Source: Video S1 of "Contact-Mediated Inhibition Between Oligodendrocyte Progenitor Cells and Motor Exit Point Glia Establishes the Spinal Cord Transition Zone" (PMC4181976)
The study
The authors use live imaging, photoconversion fate-mapping and laser ablation in zebrafish embryos to study how central (CNS) and peripheral (PNS) glia are arranged where motor axons leave the spinal cord, the motor exit point (MEP).

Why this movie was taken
It shows normal development before myelination, in an unablated Tg(sox10:eos) embryo. Eos, shown in greyscale, labels sox10+ cells of both central and peripheral glial lineages, including oligodendrocyte progenitor cells (OPCs) in the spinal cord and glia on the motor root. Left and right panels are the same movie, with and without annotation: black dot, a cell in the CNS; grey (near-white) dot, a motor root glial cell in the periphery. Probably a lateral view, dorsal up and anterior left, as in the matching figure. Excerpt of a 14-h spinning-disc confocal time-lapse (58–72 h postfertilization); printed clock 0–160 min. The caption gives 2.5 min per image, though the frame count suggests nearer 2 min. Playback is deliberately frozen at 90 min. No scale bar.

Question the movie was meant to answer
How do sox10+ cells and their processes on either side of the MEP behave over time, and do they interact?

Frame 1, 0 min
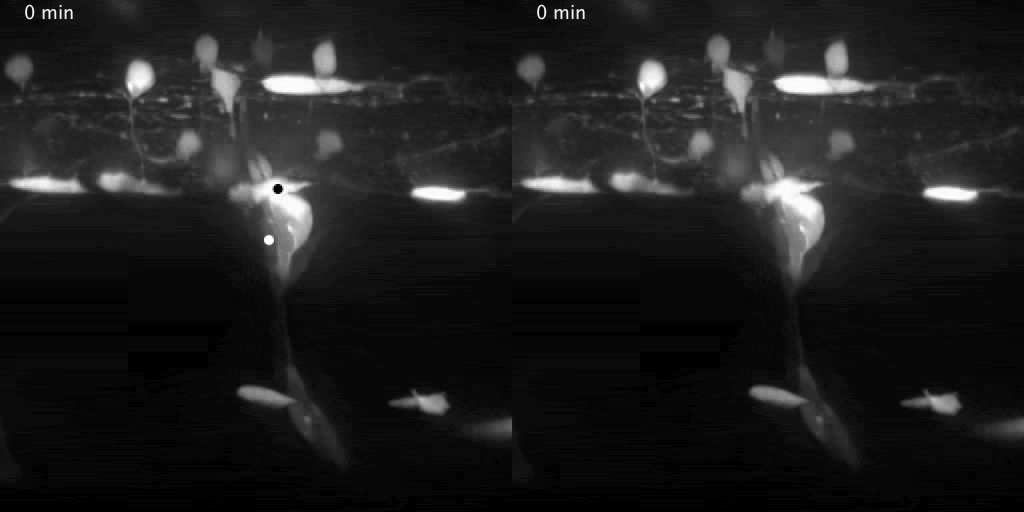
Motor axons leave the spinal cord through the motor exit point, a gap in its ventral edge where central and peripheral glia meet. In many vertebrates axons cross such boundaries while most glial cell bodies stay on their own side. How the glia keep that arrangement is the question here: do sox10+ cells on the two sides probe, touch and respond to each other before myelin forms?

Eos fills cells of both lineages, so shape and position must help tell them apart. Within the cord, flattened, elongated cells along the ventral edge and a more dorsal tract are probably OPCs. Rounder cells, one sending a slender, largely unbranched process ventrally, are more likely neurons: in the same authors' embryos photoconverted at 48 hpf, many such cells carry Eos made before then, while the elongated ventral-edge cells do not.

At the start, the black-dotted CNS cell sits at the exit point, with short processes reaching along the ventral edge and into the cord. Directly beneath, a bright teardrop-shaped cell occupies the proximal root and tapers ventrally. The root glial dot lies on much dimmer signal along this cell's anterior flank. In the authors' photoconverted embryos the marked root glial cell is likewise faint and lies beside a brighter, earlier-labelled cell, as neural crest derivatives are (PMC7886336). The teardrop may therefore be a dorsal root ganglion cell, not the marked glial cell. Elongated cells farther out are probably Schwann-lineage. The CNS cell and teardrop are closely apposed, but saturated signal hides any contact, and one frame cannot show whether processes cross the boundary.

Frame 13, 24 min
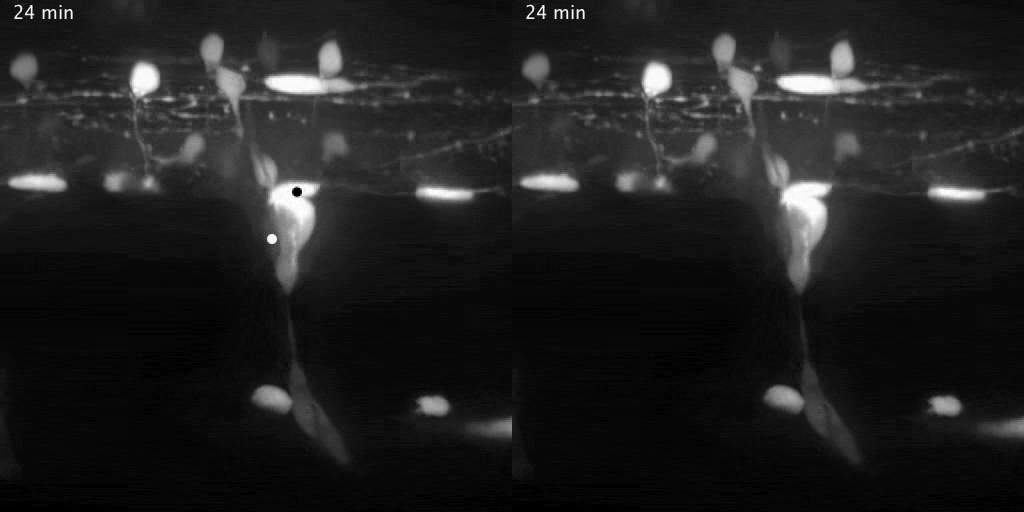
The CNS cell draws in its anterior side and gathers itself over the exit point. The lobe that reached anteriorly along the ventral edge of the cord shrinks within about 12 min, and a short posterior spike is replaced by a blunter end. By 24 min the cell is compact, and its anterior edge has moved several times farther than its posterior tip. Its apparent shift is therefore mostly one-sided retraction, probably driven by actin turnover and actomyosin contraction, as in motile OPCs elsewhere. The lobe could also belong to an overlapping cell.

The bright teardrop cell holds its place on the proximal root while its ventral taper fills out into a dimmer, blunter swelling. Cytoplasm may have moved along the nerve, or a second, dimmer cell may be emerging from behind it. The dim flank under the root glial dot does not visibly change, and no cell body crosses the boundary.

Whether contact triggered the retraction is unclear, because other cells also remodel: a nearby ventral-edge CNS cell shortens, and two peripheral cells farther out round up. Retraction alone is therefore not evidence of repulsion.

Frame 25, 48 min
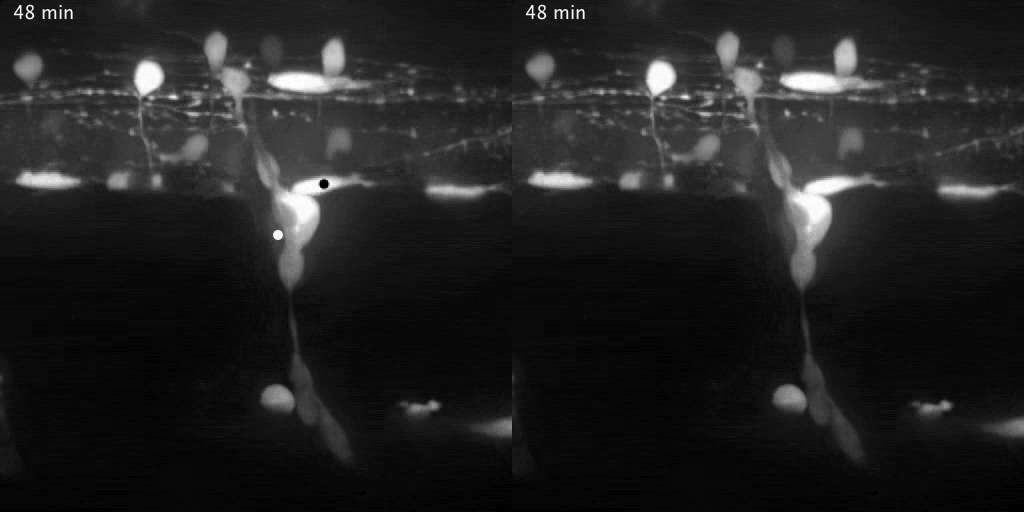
The CNS cell migrates posteriorly along the ventral edge of the cord, away from the exit point, with its process leading and its body following. A thin process appears by 28 min and extends toward the next ventral-edge cell, ending in a small irregular, possibly forked tip. The rear stays over the root until about 40 min and then only begins to creep forward, so most of the progress so far is at the front. The earlier retraction looks like preparation for this move. The sequence fits OPC migration elsewhere: actin-driven protrusion first, with rear release to follow.

The bright teardrop cell on the root does not follow, and neither does the dim flank under the root glial dot. A notch now separates the CNS cell from the teardrop, although its trailing end still lies close to the root. Departure after apposition fits contact-mediated repulsion, but spontaneous migration would look the same.

Just anterior to the exit point, a dim tip appears on the cord's ventral edge by about 36 min, perhaps the end of another CNS cell's process. Along the root a sharper waist now separates the teardrop from the dimmer swelling, as expected if two cells overlap there. Farther out, a rounded peripheral cell becomes small and fragmented, perhaps dying.

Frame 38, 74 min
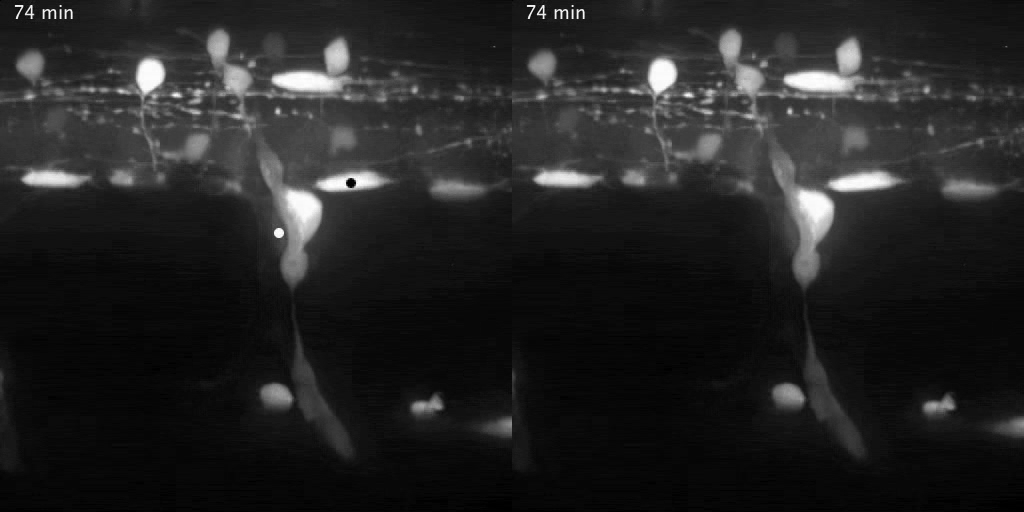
The CNS cell detaches from the exit point, then stalls and begins to come back. Its rear lingers beside the root until about 52 min, then advances quickly, opening a dark gap by 60 min. Meanwhile its leading process reaches close to the next ventral-edge CNS cell. After about 66 min this process shortens and the rear edges back toward the root, while the cells on the root barely shift, so the reversal is real though small. OPCs elsewhere retract from contact with one another, which helps space them (PMC8766310); spontaneous switching of polarity could look the same, and contact is not resolved here. Whatever drove the departure, it does not prevent reapproach.

The bright teardrop cell stays put. As the gap opens its dorsal shoulder rounds, and a dimmer strand along its anterior side runs into the ventral bulb, close to the root glial dot. This favours several overlapping cells on the root over one cell moving its cytoplasm, and the marked glial cell is probably among the dim ones. Farther out, the fragmented cell keeps changing shape without disappearing, so it may be motile, or a phagocyte carrying Eos, rather than dying.

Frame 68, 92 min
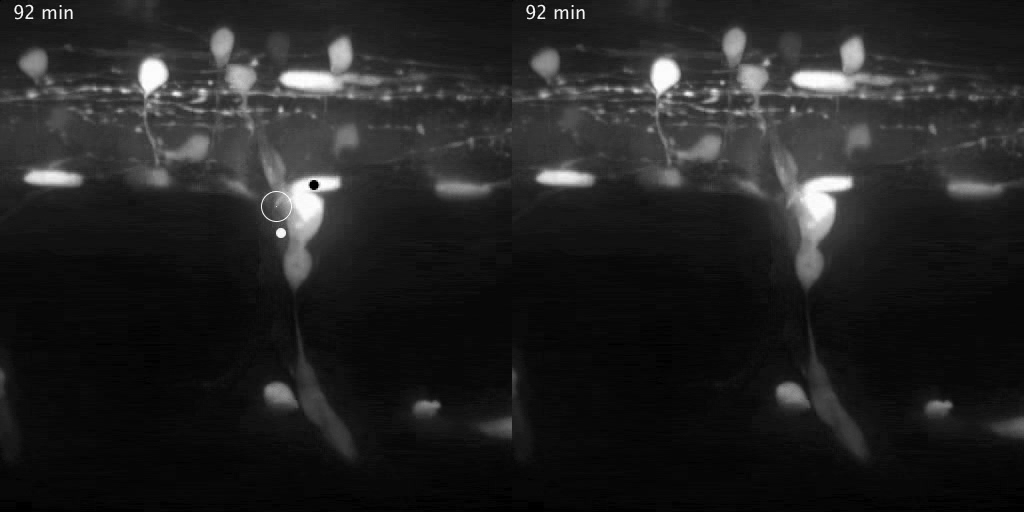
The CNS cell reverses polarity and returns to the exit point, where it appears to send a fine process into the periphery. By 84 min its former rear has become a tapered leading process over the dorsal shoulder of the bright teardrop cell. Its posterior end withdraws at the same time into a blunt edge, faster than the new front advances, so the cell shortens and the space to the next ventral-edge CNS cell widens. This fits a front-rear switch, probably through new actin assembly anteriorly and contraction behind.

By 90 min a thin, slightly forked tip emerges on the anterior side of the root just below the cord edge and points down the flank toward the root glial dot. It joins the line of the CNS cell's process. The authors' circle has followed that process since 80 min, so they evidently treat the tip as this cell's. A dim process reaching the root from the anterior side of the cord, or the strand, cannot be excluded as its source. If it is the CNS cell's, the boundary admits a probing process while the cell body stays inside.

The cells on the root hold position. Contact with the marked root glial cell is plausible at this tip, but no retraction from it is visible yet.

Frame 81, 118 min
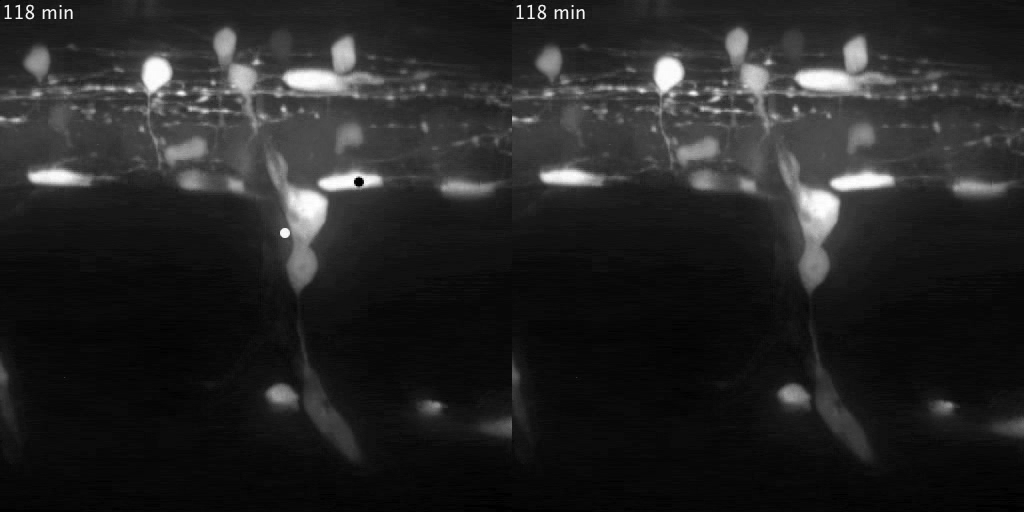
The CNS cell withdraws from the periphery and leaves the exit point a second time. The fine tip beside the root is faint by 94 min and gone by 96 min, as the cell's posterior end sharpens into a new leading edge. The body then slides posteriorly along the cord's ventral edge while a thinning tail lingers over the bright teardrop cell's shoulder. That tail releases between about 106 and 110 min, leaving a clear gap, and the cell then almost stops. The tip's loss just as this cell retreats favours it being the CNS cell's process, though its attachment was never fully resolved.

A probe lasting only about 4 min, followed at once by departure, strengthens the case for contact-mediated repulsion, which other work reports for OPC processes meeting motor exit point glia (PMC6190867). Adhesion loss plus actomyosin-driven rear retraction would probably carry it out. Spontaneous polarity switching remains possible. The cells on the root neither retreat nor follow, so any visible response is one-sided.

Meanwhile a dimmer CNS cell, perhaps another OPC, moves its body along the ventral edge toward the dim process already standing on the anterior side of the exit point. Its rear had begun to come forward by about 88 min, while the marked cell was still there, so the marked cell's departure did not start this approach.

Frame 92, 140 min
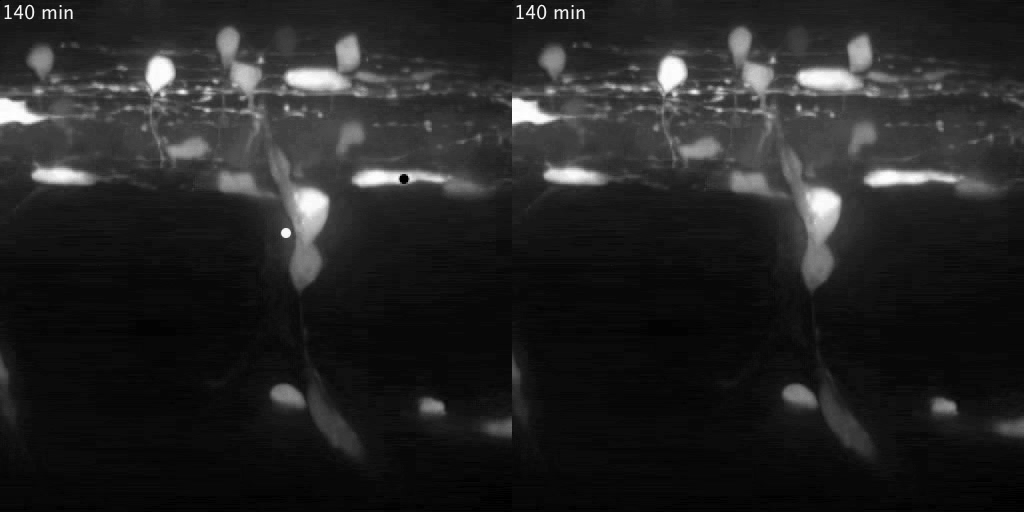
The CNS cell resumes its migration away from the exit point, repeating its earlier two-step mode of movement. It shortens slightly, then from about 124 min extends a thin process posteriorly that nearly reaches the next ventral-edge CNS cell by 126-130 min while the body barely moves. After about 134 min the rear comes forward and the process thickens as the body flows into it. This fits protrusion, adhesion at the front, then rear contraction. A clear gap separates its rear from the root by then, so this advance does not need ongoing contact with the cells there.

By 140 min its front meets or overlaps that neighbour, which has not retreated; contact is still unresolved.

The dimmer CNS cell merges with the dim process ahead of it by 122 min and becomes a compact body. It points a taper at the root's anterior side and holds there. The exit point may thus be probed by more than one cell, though a crossing is not visible. The cells on the root stay put.

In the dorsal tract a bright cell, probably another OPC, moves in from the anterior side behind a thin process, so motility is not confined to the exit point. The fragmented peripheral cell, which had nearly faded from view by about 108 min, regains its size by 132 min, so it probably shifted in depth and was not cleared.

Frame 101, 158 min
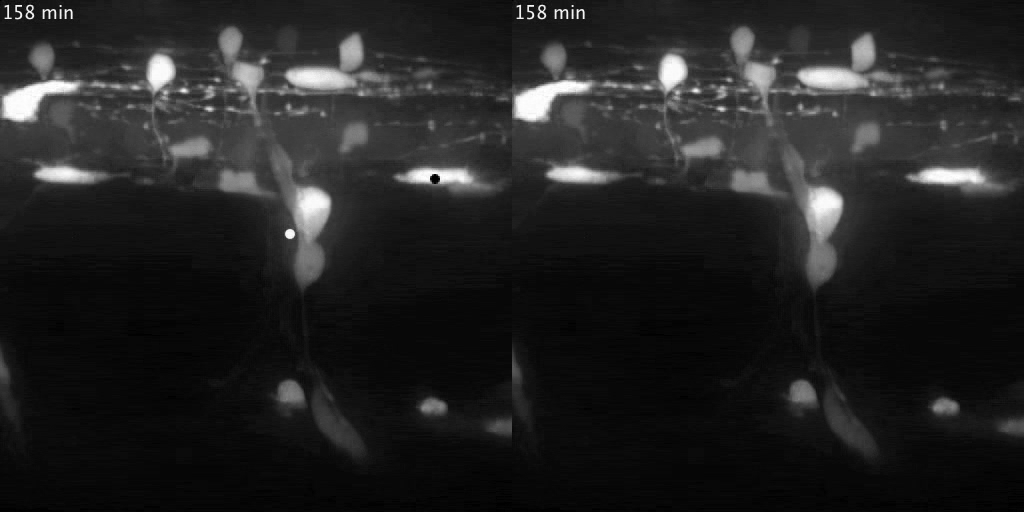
The CNS cell finishes its advance away from the exit point, then stalls against the next ventral-edge CNS cell. Its rear comes forward steadily until about 156 min while its front gains less ground, so the cell shortens as it moves, fitting rear contraction against a slowing front. The front becomes blunt and frayed where it overlaps about half of the neighbour. Contact inhibition could explain the stall, as between OPCs elsewhere (PMC8766310), but the neighbour does not retreat and the overlap suggests that the cells lie at different depths. By 158 min a small taper reappears at the rear, too slight to call another reversal.

The cells on the root stay in place throughout. The dimmer CNS cell keeps its process at the root's anterior side without a visible crossing, so the periphery gains no new occupant here.

In the dorsal tract the bright cell withdraws its first thin process by about 150 min and sends out a new one more dorsally, which then thickens along the axons. It has probably exchanged one exploratory process for a leading process that follows the axon bundle. The fragmented peripheral cell briefly sprouts projections near 154 min and compacts again, which fits a motile cell, although blebbing of a dying one could look similar.

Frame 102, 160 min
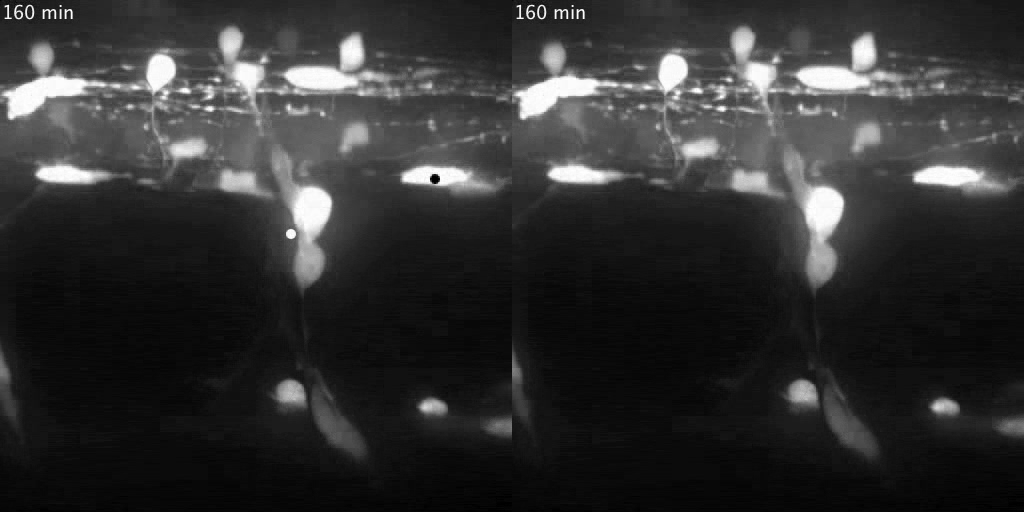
The glia on the two sides of the exit point end the sequence apart, with little change in these last 2 min. The CNS cell loses the small rear taper even though the whole field brightens, which would make a thin process easier to see. The taper was therefore a brief probe or a flicker, not a third return. The field-wide brightening is an imaging change, not new Eos expression.

The cells on the root keep their places and shapes, and the dimmer CNS cell still points its process at the root without a visible crossing. In the dorsal tract, the bright cell's rear and front both appear slightly more posterior, consistent with continued migration.

Over the whole movie, the CNS cell twice lay at the exit point and twice left, once just after a fine process had dipped beside the marked root glia, while no cell body crossed. That fits contact-mediated repulsion of a motile, probable OPC by a stationary peripheral glial cell, but in this unablated embryo it remains a correlation. Ablation in other embryos supports it: without motor exit point glia, OPCs leave the cord (PMC6190867).

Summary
Sox10+ glia meet at the motor exit point under different rules. In this movie the marked CNS cell, probably an OPC, patrols the cord's ventral edge, while the cells on the proximal root stay in place. The root glial dot lies on dim signal beside a bright teardrop-shaped cell, so the marked glial cell is probably the dim one and the teardrop perhaps a dorsal root ganglion cell. The CNS cell starts over the root, draws in its anterior lobe by 24 min, and moves posteriorly behind a thin process, opening a gap by 60 min. From about 66 min it reverses, and by 84–92 min it lies over the root again. A fine tip, probably its own, appears beside the root at about 90 min, pointing toward the marked glial cell, and is gone by 96 min. The cell leaves again, releases its tail by about 110 min, pauses, then sends out a process from about 124 min, advances, and stalls against the next ventral-edge CNS cell by 158 min. Each advance fits front protrusion followed by rear contraction, although cytoskeletal activity is not labelled. No cell body is seen to cross the boundary. Contact-mediated repulsion could explain the two departures and would help keep central glia inside the cord.

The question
Partly answered. The movie clearly shows that the CNS cell leaves, returns and leaves again (0, 48, 92 and 140 min) while the cells on the root stay in place. It also supports brief probing of the periphery by a CNS process, in the circled region at 90–94 min, though the tip's attachment is unresolved. Interaction is suggested by the tip's loss within minutes and the departure that follows. Membrane contact is not resolved, overlap with the bright teardrop cell need not mean contact with the marked glial cell, and two departures by one cell cannot exclude spontaneous polarity switching. The advance after 124 min begins with a clear gap from the root, so the cell can move without it. The causal test lies in other embryos: after root glial ablation (Video S6), unconverted CNS cells extend processes out by 440 min and have cell bodies outside by 680 min, and later work describes OPC retraction on contact with these glia (PMC6190867).

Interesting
1. A dimmer CNS cell moves up to the anterior side of the exit point and remains there at 140 and 160 min. A dim process, probably its own, stands there from about 36 min, and its body starts forward by about 88 min, before the marked cell leaves. CNS glia might survey the site together rather than take turns. Confidence is moderate for the timing and low for a link. Ablating one cell and timing arrivals at many exit points would test it.

2. A dim bipolar spindle at the level of the ventral cord lines up with a strand along the root's anterior side (48–160 min). It could be a dorsal root ganglion neuron or glial cell lying beside the cord and overlapping it in projection, since a similar cell in Video S3 carries Eos converted at 48 hpf, as neural crest derivatives do (PMC7886336). A labelled motor neuron or separate overlapping cells remain possible. Confidence is moderate at most. Photoconversion at 48 hpf, with a sensory neuron reporter and optical cross-sections, would distinguish these and also identify the bright teardrop cell.

3. The marked cell stalls over its CNS neighbour without the neighbour retreating (158–160 min). Contact inhibition may space OPCs, and might resemble the response at the root. Confidence is low, since the two overlap by about half the neighbour's length and probably differ in depth. Membrane labelling and removal of the neighbour would test it.

